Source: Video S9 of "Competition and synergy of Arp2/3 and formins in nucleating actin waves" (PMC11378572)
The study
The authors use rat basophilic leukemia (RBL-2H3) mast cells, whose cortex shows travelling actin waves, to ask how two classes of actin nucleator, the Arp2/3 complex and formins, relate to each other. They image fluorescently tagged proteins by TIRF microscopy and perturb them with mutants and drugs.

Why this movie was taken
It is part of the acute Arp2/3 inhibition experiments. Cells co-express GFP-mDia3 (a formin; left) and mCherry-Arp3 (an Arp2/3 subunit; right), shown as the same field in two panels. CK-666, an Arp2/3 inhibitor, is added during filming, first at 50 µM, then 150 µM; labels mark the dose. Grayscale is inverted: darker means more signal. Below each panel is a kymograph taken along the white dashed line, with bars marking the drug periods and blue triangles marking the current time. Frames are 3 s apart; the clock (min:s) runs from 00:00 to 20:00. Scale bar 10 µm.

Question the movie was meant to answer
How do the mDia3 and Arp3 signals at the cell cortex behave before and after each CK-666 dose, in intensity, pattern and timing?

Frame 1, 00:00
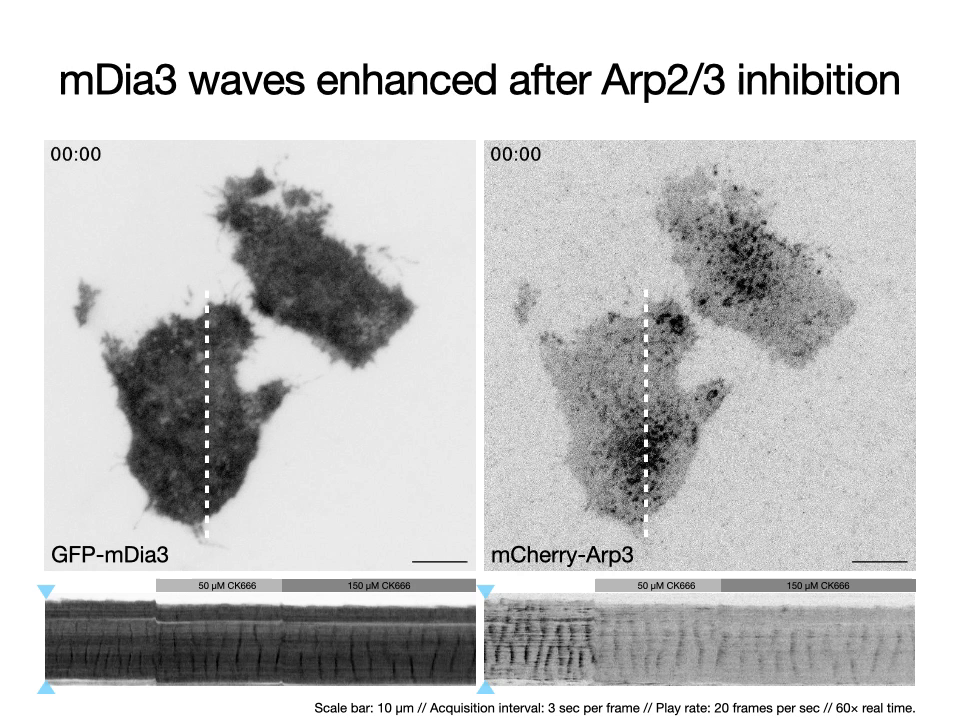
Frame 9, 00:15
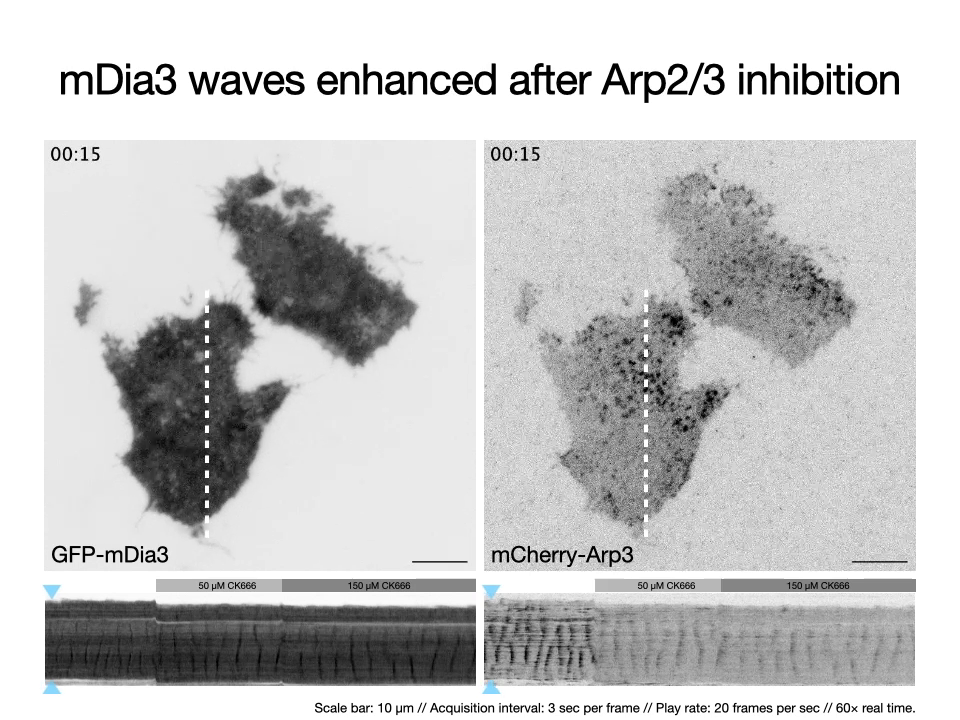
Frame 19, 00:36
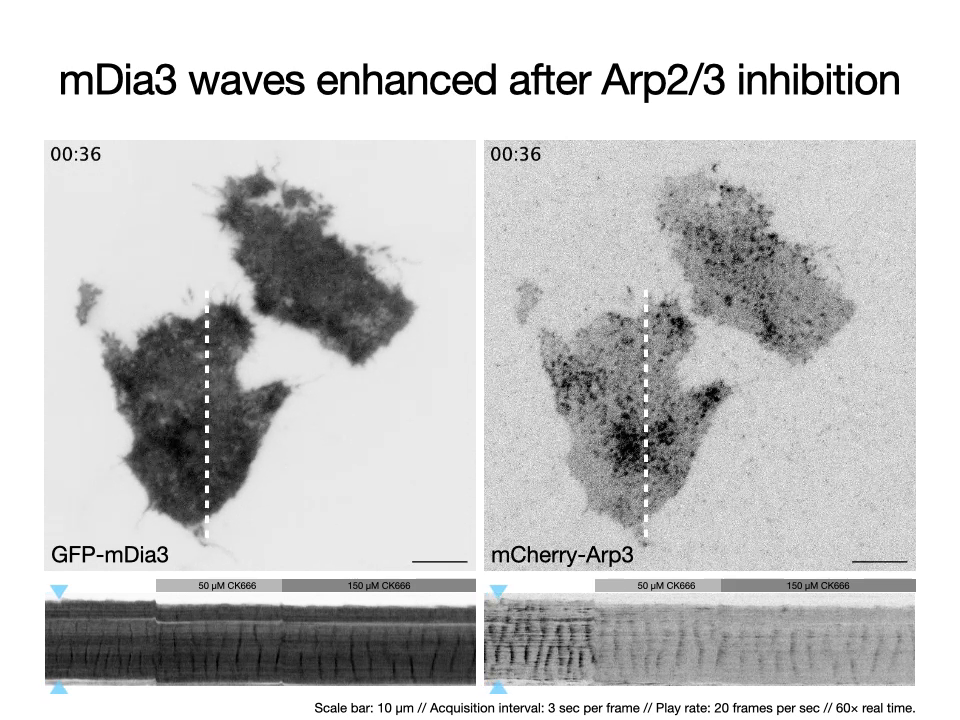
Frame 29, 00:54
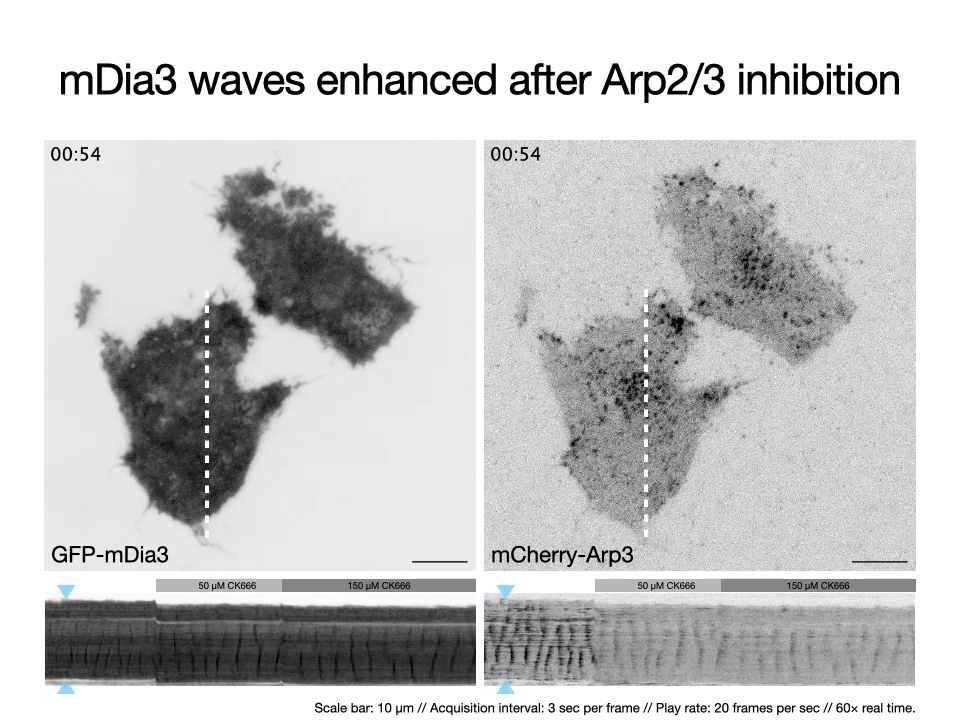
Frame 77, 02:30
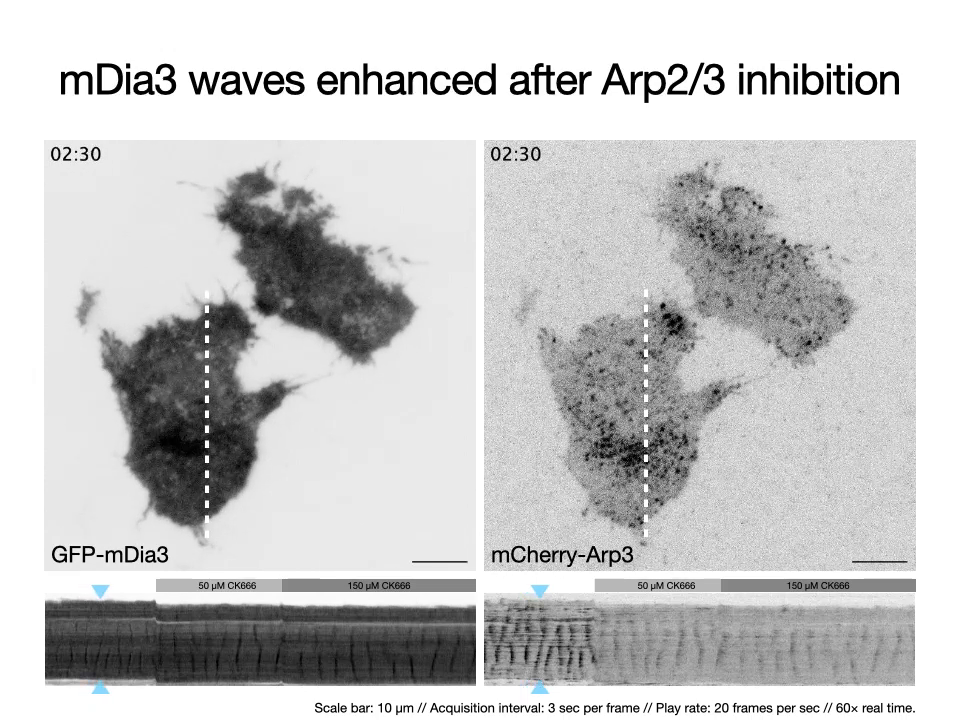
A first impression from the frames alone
The formin-to-Arp2/3 delay stays near 5 s while the cycle lengthens. mDia3 rises before Arp3 at the same place before drug (02:27-02:30, 03:30-03:36, 04:42-04:48), at 50 µM (09:36, 10:00-10:06) and at 150 µM (12:03-12:06, 18:00-18:30). My measured lag stays about 5 s while the lined cell's period grows from about 36 s to 50-55 s. A lag fixed in time rather than in cycle fraction would suggest that one local step sets the interval between the two recruitments and another process sets recovery. Mother filaments made by the formin, or a lipid conversion, are possible steps, but both are guesses. If the lag scaled with the period it would become only about 7 s, and frames are 3 s apart, so the distinction is near the limit of this movie.

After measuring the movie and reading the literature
Arp2/3 inhibitor lengthens the formin-to-Arp2/3 delay
In four filmed mast cells, the gap between an early wave protein (a formin or active Cdc42) and the Arp2/3 complex grew by roughly one second after an Arp2/3 inhibitor was added, yet under constant conditions slow cycles mostly had no longer a gap than fast ones.

Two tests that the cause would need cannot be run: there is no vehicle control, and no swapped-tag or faster imaging. What follows is timing in four cells, not mechanism.

The first reader saw mDia3 lead Arp3 by about 5 s at every drug stage while cycles lengthened, and proposed a fixed local step. The order and rough size hold in both S9 cells. Constancy does not. The lead rises from 4.8±0.1 to 5.8±0.2 s in the lined cell and from 3.8±0.2 to 5.3±0.3 s in the upper cell at 50 µM, then stays level (5.5, 5.3 s) at 150 µM (18). Half-rise and midpoint timing agree; the upper cell's peak timing at 150 µM does not clearly differ from baseline (10). Pulses broaden by about a third (10).

Is the lead a share of the cycle? The first dose alone could be read so. At the second dose in S9 the period grows and the lead does not (10, 18). Natural variation is the better test: waves after long gaps show no longer lead in all six S9 cell-stages (11), although simulated proportional scaling would show (38). Two baseline slopes are slightly negative, unexplained.

Other movies mostly agree. FMNL1 leads Arp3 by 1.4, 2.2, 2.7 s, and a Cdc42 sensor by 6.2, 7.6 s (24); the rise is therefore in 4 of 4 cells, including half-rise timing, though weakly for Cdc42 (42). Four of their five stages match a fixed delay within a stage (24, 40). S8 at 150 µM lies midway between fixed and proportional, and its second-dose rise matches its period rise; this is real evidence for some coupling. The Cdc42 cell's cycle did not lengthen, unlike the paper's pooled data (24, 41).

Green leak into red would hide the rise rather than make it (18, 21, 42). Saturation is small, and pre-drug diffuse Arp3 is not slow enough to explain it (28). Medium exchange remains open.

My reading, by inference: an excitable pulse whose internal timing slows when Arp2/3 is weakened, with recovery varying largely apart. Nothing here tests formin-made mother filaments or lipid conversion, and parallel recruitment downstream of Cdc42 fits equally well.

The source paper gives untreated delays, calls them constant and shows longer periods after drug (4, 25); Figures 1, 5, 7, S6 and S7 plot no delay after CK-666 (14, 15, 22, 39, 41). A sister paper gives untreated delays (34), and feedback strength is known to shape pulse width and period in other cells (35). What remains new is the delay by drug stage and its weak link to cycle length: a modest extension.

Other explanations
1. Strictly fixed lag (first reader): rise in 4 of 4 cells speaks against it (18, 24). 0.07.
2. Fixed fraction of the cycle: explains the first dose in S9 and the second dose in S8; against it, 10 of 11 within-stage slopes (11, 24, 38, 40), the second dose in S9 (10, 18), and S10. 0.18. The recovery simulations used assumed noise and 15% missed waves, so exclusion is good, not absolute.
3. GFP leak into red: would shorten post-drug lag, so correction raises it (S9 at 10%: 6.3-6.4 s at 50 µM in the lined cell and 150 µM; 5.9 s upper at 50 µM; 18). Fine moving texture puts leak at -0.02 to 0.05 in S9 (21) and 0.01-0.04 in S8/S10 (42). Static texture slope is 0.15-0.19 after drug (21), which may be shared topography; not ruled out, direction still upward. 0.05 as cause of the rise.
4. Whole-cell focus change: removing cell-wide fluctuation shifts the lag by at most 0.22 s in S9 (18). Not tested in S8/S10. 0.05.
5. Loss of fast puncta leaving a slow diffuse pool: before drug, diffuse Arp3 lags 4.91/3.92 s in S9, below the post-drug 5.8/5.3 (28). Diffuse lag also rises in S8 (1.79 to 3.15) and S10 (6.48 to 8.08) (29). But puncta do lag less than diffuse signal before drug (4.10/2.64; 28), so a small contribution is possible. 0.07.
6. Saturation: S9 at most 0.24% (28); S8 Arp3 baseline 3.1%, later 1.2% (29). Unlikely.
7. Medium exchange or time in culture: untested without vehicle; the step coincides with addition. 0.15.

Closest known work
PMC11378572 (source, opened): nearest. Same: order, untreated delays, longer period after CK-666, statement of constant delay. Left as new: the delay by drug stage, and its lack of dependence on cycle length.
PMC10985548 (opened in passages, 34): RBL waves; N-WASP leads Arp3 by about 3 s, mDia3 leads FBP17 by 1.8 s, waves persist in 50 µM CK-666; passages seen give no lag after drug.
PMC9206115 (opened in passages, 35): starfish/frog Rho waves; more RGA-3/4 (inhibitor) shortens period and temporal width, and delays between components are measured. Same kind of idea (feedback strength shapes the pulse), different proteins, no lag-versus-cycle test seen.
PMC13281794 (opened in passages, 33): mitotic Cdc42 wave period depends on PI(3,4)P2 and cell size; no inter-protein delay seen.
PMC12839969, PMC4905281: search results only (26, 31).

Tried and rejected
Autocorrelation period was ambiguous at baseline (mDia3 74 and 63 s, near double; 7) and in Cdc42 S10 (60 then 39 s; 24), so intervals and spectra were used. Peak-detected intervals include missed or false peaks; simulation shows this roughly halves a true slope at most settings (38, 40), so I compare with simulated, not ideal, slopes. Spectral phase lag 5.3/6.7/6.5 s (lined) and 5.4/6.0/5.7 s (upper) agrees in direction, with a smaller rise in the upper cell; expressed as phase it FALLS, 54/54/45 and 62/42/35 degrees (7). Low-pass (>25 s) lag 5.2/6.9/6.2 and 3.9/5.8/5.6 (18). Bleed, common-mode, puncta/diffuse and saturation checks: 18, 21, 28, 29, 42. Embedded kymographs were only inspected (6). Files 10 and 5 opened, unsuitable (12, 20).

